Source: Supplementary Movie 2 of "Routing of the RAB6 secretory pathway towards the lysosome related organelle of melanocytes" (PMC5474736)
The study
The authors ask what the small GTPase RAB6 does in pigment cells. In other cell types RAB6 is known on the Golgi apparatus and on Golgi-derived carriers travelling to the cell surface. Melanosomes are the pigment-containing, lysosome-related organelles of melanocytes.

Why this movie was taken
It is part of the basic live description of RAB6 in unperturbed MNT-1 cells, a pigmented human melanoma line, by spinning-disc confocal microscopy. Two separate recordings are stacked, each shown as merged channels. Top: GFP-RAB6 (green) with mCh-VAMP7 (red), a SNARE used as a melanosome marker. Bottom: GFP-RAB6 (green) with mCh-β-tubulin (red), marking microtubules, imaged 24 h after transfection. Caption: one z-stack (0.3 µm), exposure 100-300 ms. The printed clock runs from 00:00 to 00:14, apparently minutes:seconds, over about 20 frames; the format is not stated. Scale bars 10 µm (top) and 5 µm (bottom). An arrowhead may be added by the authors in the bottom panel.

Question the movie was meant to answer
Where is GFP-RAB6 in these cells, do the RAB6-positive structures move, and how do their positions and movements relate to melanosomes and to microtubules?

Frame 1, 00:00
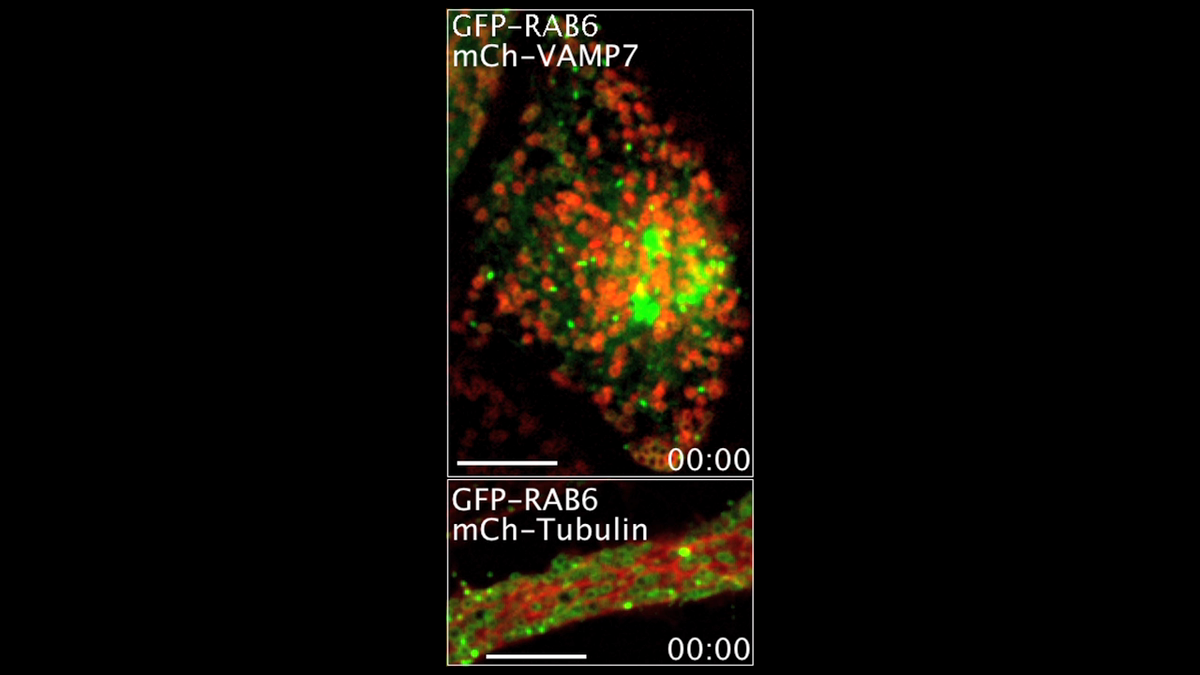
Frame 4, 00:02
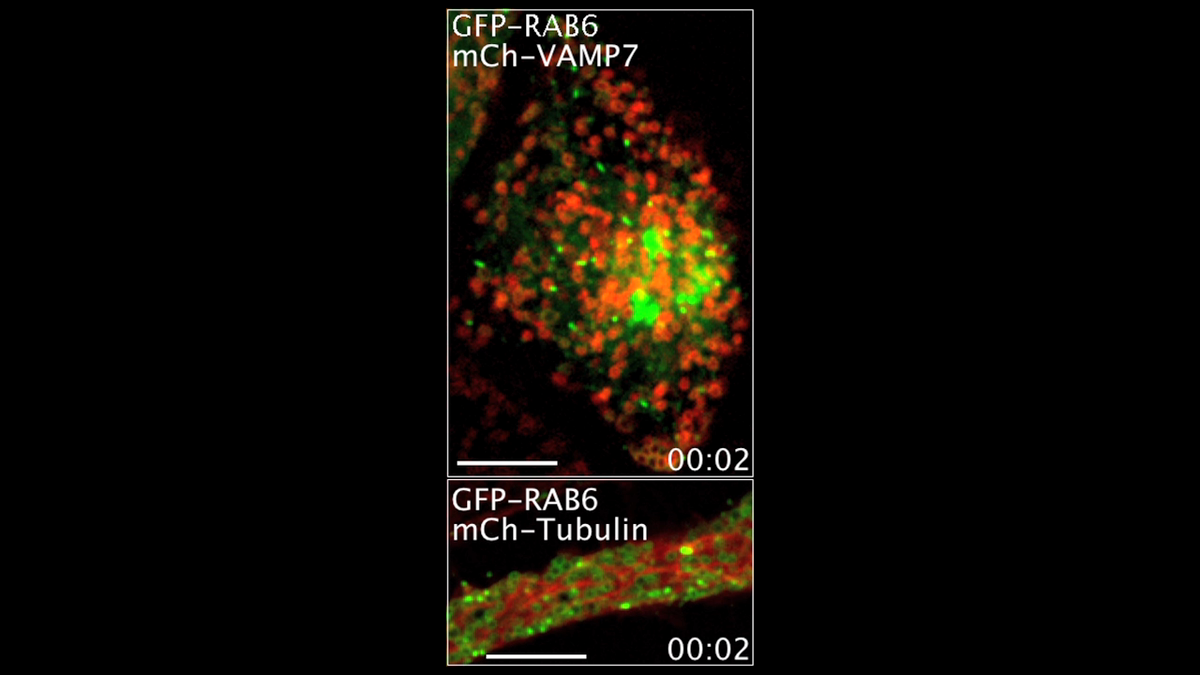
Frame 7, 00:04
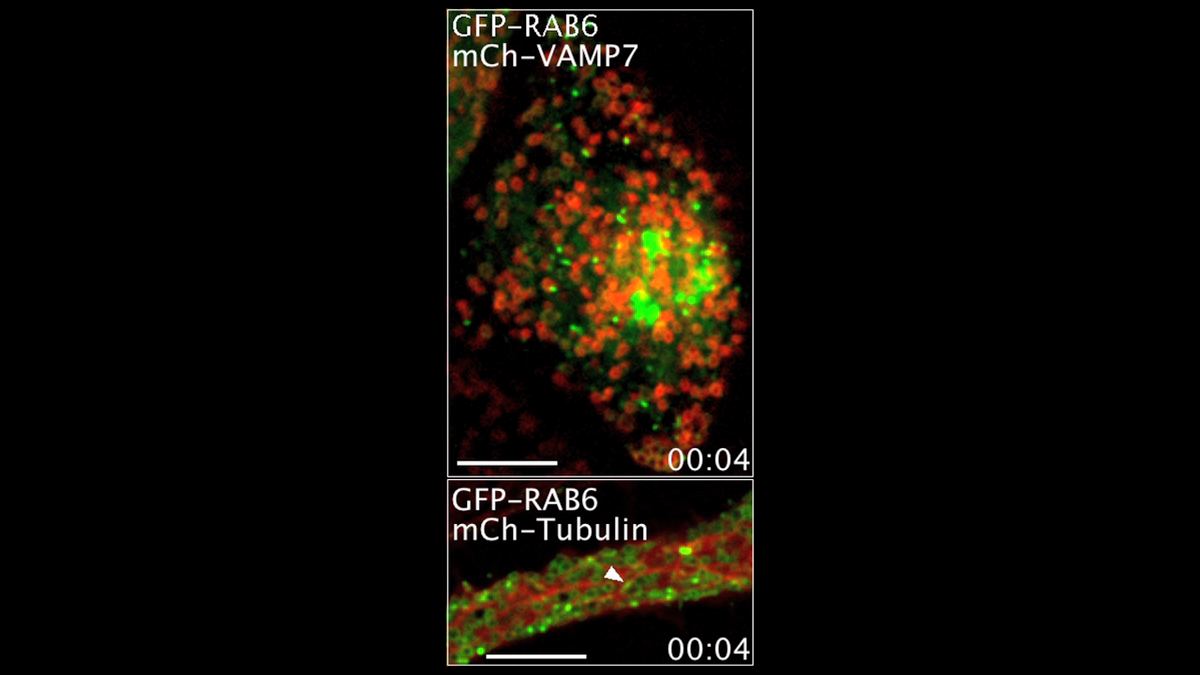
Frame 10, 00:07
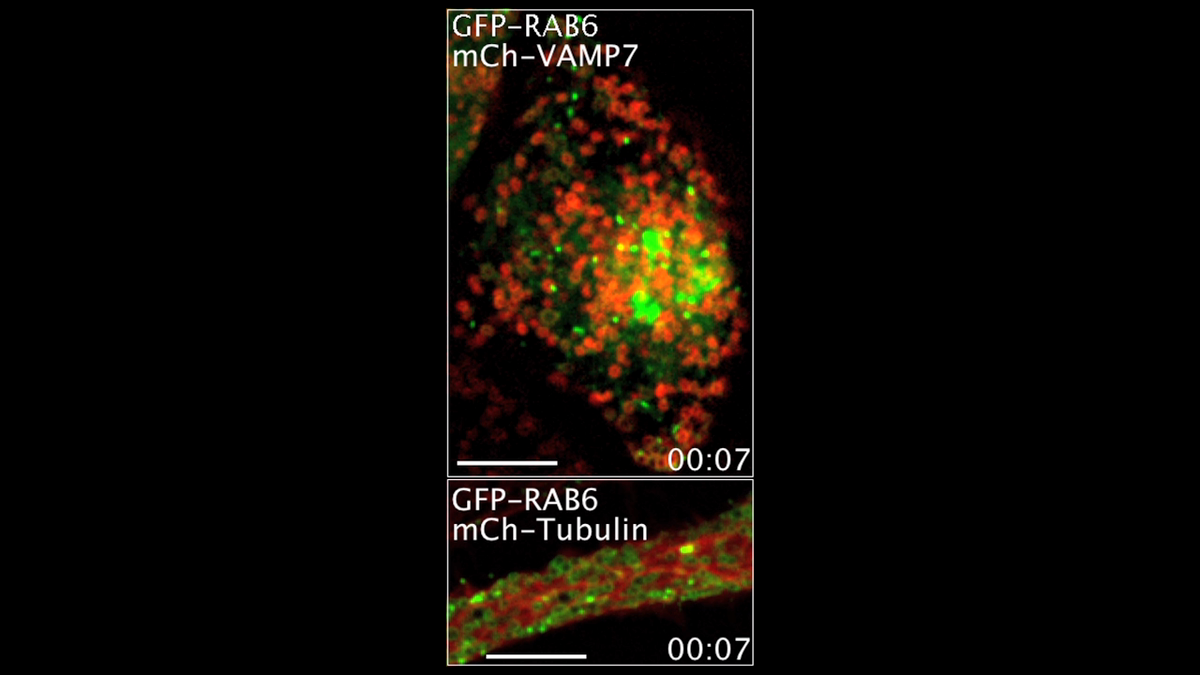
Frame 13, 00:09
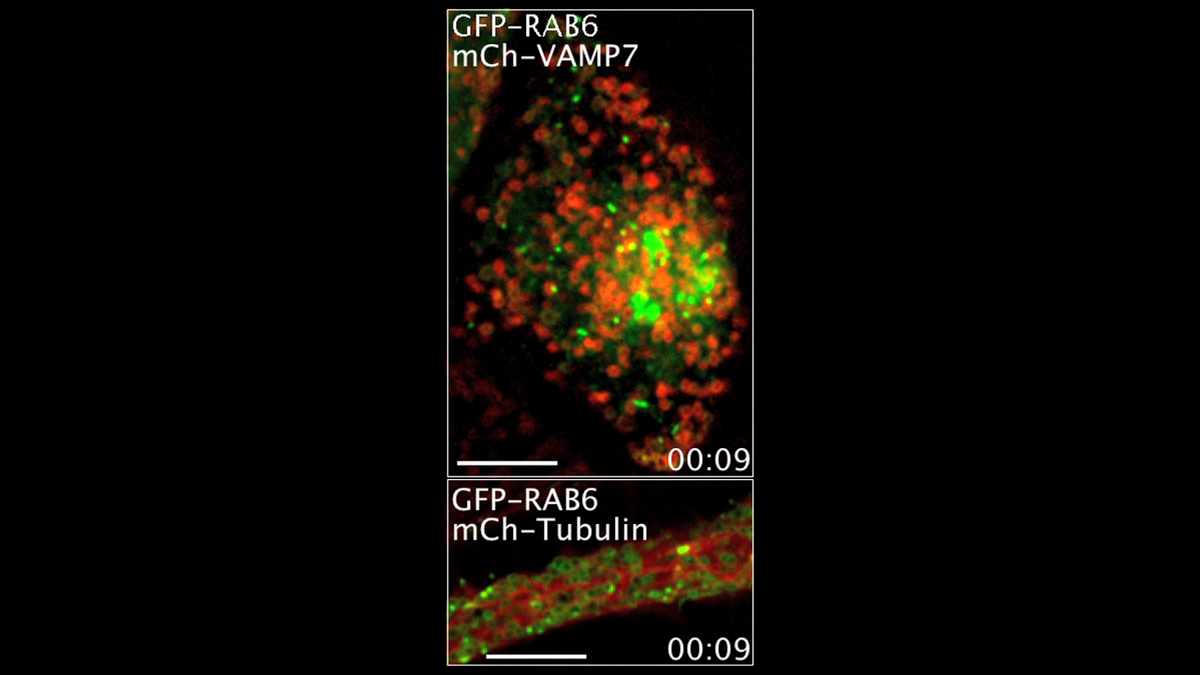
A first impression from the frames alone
A RAB6 punctum stays at one VAMP7 ring for about 11 s, ends nearer its centre, then loses its RAB6 signal in a few frames. Seen: the punctum sits at the rim of a VAMP7 organelle from frame 1. Around frames 14-17 it overlaps the organelle more centrally, and it dims and is gone by frame 18 while the organelle remains. Other parked puncta keep their brightness, so general bleaching is unlikely. Established: RAB proteins can leave membranes after GTP hydrolysis, and RAB6 carriers in other cells can dock before fusing. Inference: this could be dock, delay, then fusion with a melanosome or loss of RAB6. It is the nearest thing to a delivery event here. The ring slides relative to the punctum before the fading, so it could also be two unrelated structures passing, or loss of focus.

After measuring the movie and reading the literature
RAB6 spot fades beside a moving melanosome
One RAB6-labelled spot stays still for about 12 seconds against a pigment organelle that slides past it, then fades over about four frames without its label appearing on the organelle; without cargo or depth information the movie cannot show whether anything was delivered.

What cannot be tested comes first: this recording has one optical plane and no cargo or surface marker, so the cause of the fade stays open. The evidence is one event in one cell.

RAB6 marks carriers leaving the Golgi, and the authors propose that in pigment cells some dock at melanosomes. The first reader asked whether one RAB6 spot docks, waits and then delivers.

The spot is real. It stays within about 0.2 µm for 17 frames, to clock 00:12, against a VAMP7 organelle on the cell's left flank. Its signal is flat for 14 frames, falls to 0.73, 0.67 and 0.51, and is nearly gone at frame 18. Thirteen other parked spots keep 0.88-1.14 over the frames where this one averages 0.73 at its peak. Bleaching is therefore excluded, and a whole-field drop of about 7% in both channels at that time cannot be the main cause.

The 'moves to the centre' part is corrected. The spot does not move; the melanosome slides past it. Separation shrinks from about 0.75 to 0.40 µm at frame 14, then grows, and the bearing swings by 130 degrees. The spot fades at the opposite, upper edge as the organelle leaves. RAB6 signal does not rise on the organelle, although the movies were denoised and background-subtracted, so faint transfer could be missed.

Loss in place is not rare here: 5 of 17 parked peripheral spots vanish, 2 of the 5 with little VAMP7 contact. Four vanish in a single step; only this one fades gradually, which does not fit a sudden detachment well. Parking was not enriched near VAMP7 in this cell (17 spots, p=0.68), whereas the paper counts 70.8% of pausing vesicles at melanosomes.

In Movie 5 one spot reaches a melanosome at frame 14 and keeps its full signal to frame 41. The paper describes pauses averaging 5.4 s and kiss-and-run without consumption; Figs 3b and S3a show spots that stay. An earlier panel of RAB6 loss with gain on rings was criticised in review and removed. RAB6 disappearing at fusion with the plasma membrane is already published.

My reading: a carrier held beside a passing melanosome and then lost from the plane (45%, inference), with cortical exocytosis (20%), melanosome delivery or RAB6 release (20%) and two overlapping carriers (14%) as rivals. Fast volumetric imaging with cargo would decide.

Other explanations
1. Exocytosis or RAB6 loss at the cell cortex, melanosome a bystander, about 20%. For: fixed position; RAB6 disappears at fusion in HeLa (PMC7710357); MNT-1 cells still secrete NPY. Against: no surface or cargo marker, z unknown, slow graded fade.
2. Fusion with, or RAB6 release at, this melanosome, about 20%. For: contact for at least 12 s, graded RAB6 loss that is an outlier among 14 spots; the paper reports 70.8% of pausing vesicles at melanosomes in control cells. Against: no rise on the organelle, spot not carried with it, organelle leaving during the fade, 2 of 5 losses occur away from VAMP7, and the authors say vesicles are not consumed.
3. Two overlapping carriers lost one after the other, about 14%. For: elongated spot becomes round with about 27% loss at f15. Against: amplitude keeps falling in f16-17; no departing spot seen.
4. Bleaching or global focus/gain step alone, about 1%: 13 controls keep 0.88-1.14.
Display processing (denoising, background removal, saturation) can hide a faint remnant or faint transfer to the organelle, which weakens the 'no transfer' result.

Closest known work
Nearest: PMC5474736 (opened), same cells and markers, pausing of RAB6 vesicles beside melanosomes. Left as new: one graded, near-complete RAB6 loss during such a contact, cause unknown.
PMC7710357 (opened): HeLa TIRF; KIF13B persists until fusion with the plasma membrane and disappears together with RAB6. Same loss from a stationary spot; different membrane and method.
PMC11406995 (opened): mCherry-Rab6a decays rapidly after exocytosis marked by pHluorin. Same kind of loss, with a fusion marker.
PMC6605799 (opened): RAB6 vesicles exocytose at hotspots near focal adhesions; cites the melanosome docking.
PMC7360120 (abstract only): ELKS1 captures Rab6 cargo in nerve terminals.

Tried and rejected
Bleaching and global focus as sole cause: rejected, 13 parked controls 0.88-1.14 against 0.73. Stage drift: at most 0.15 px per frame. Lateral departure: nothing bright within 38 px. RAB6 spreading on the organelle: no rise. Parked spots enriched near VAMP7 here: not detected (17 spots, 0.484 against 0.520 for local shifts, p=0.68); low power, and it goes against the paper's 70.8% at melanosomes. The same test in Movie 5 gave 0.904 against 0.280, but its tracks included the drawn circle, so it is discarded in either direction. My first wording that the Movie 5 spot 'travels with' its melanosome is withdrawn: that melanosome moves too little to tell. Movie 3: weak, Golgi-contaminated tracks, not counted.

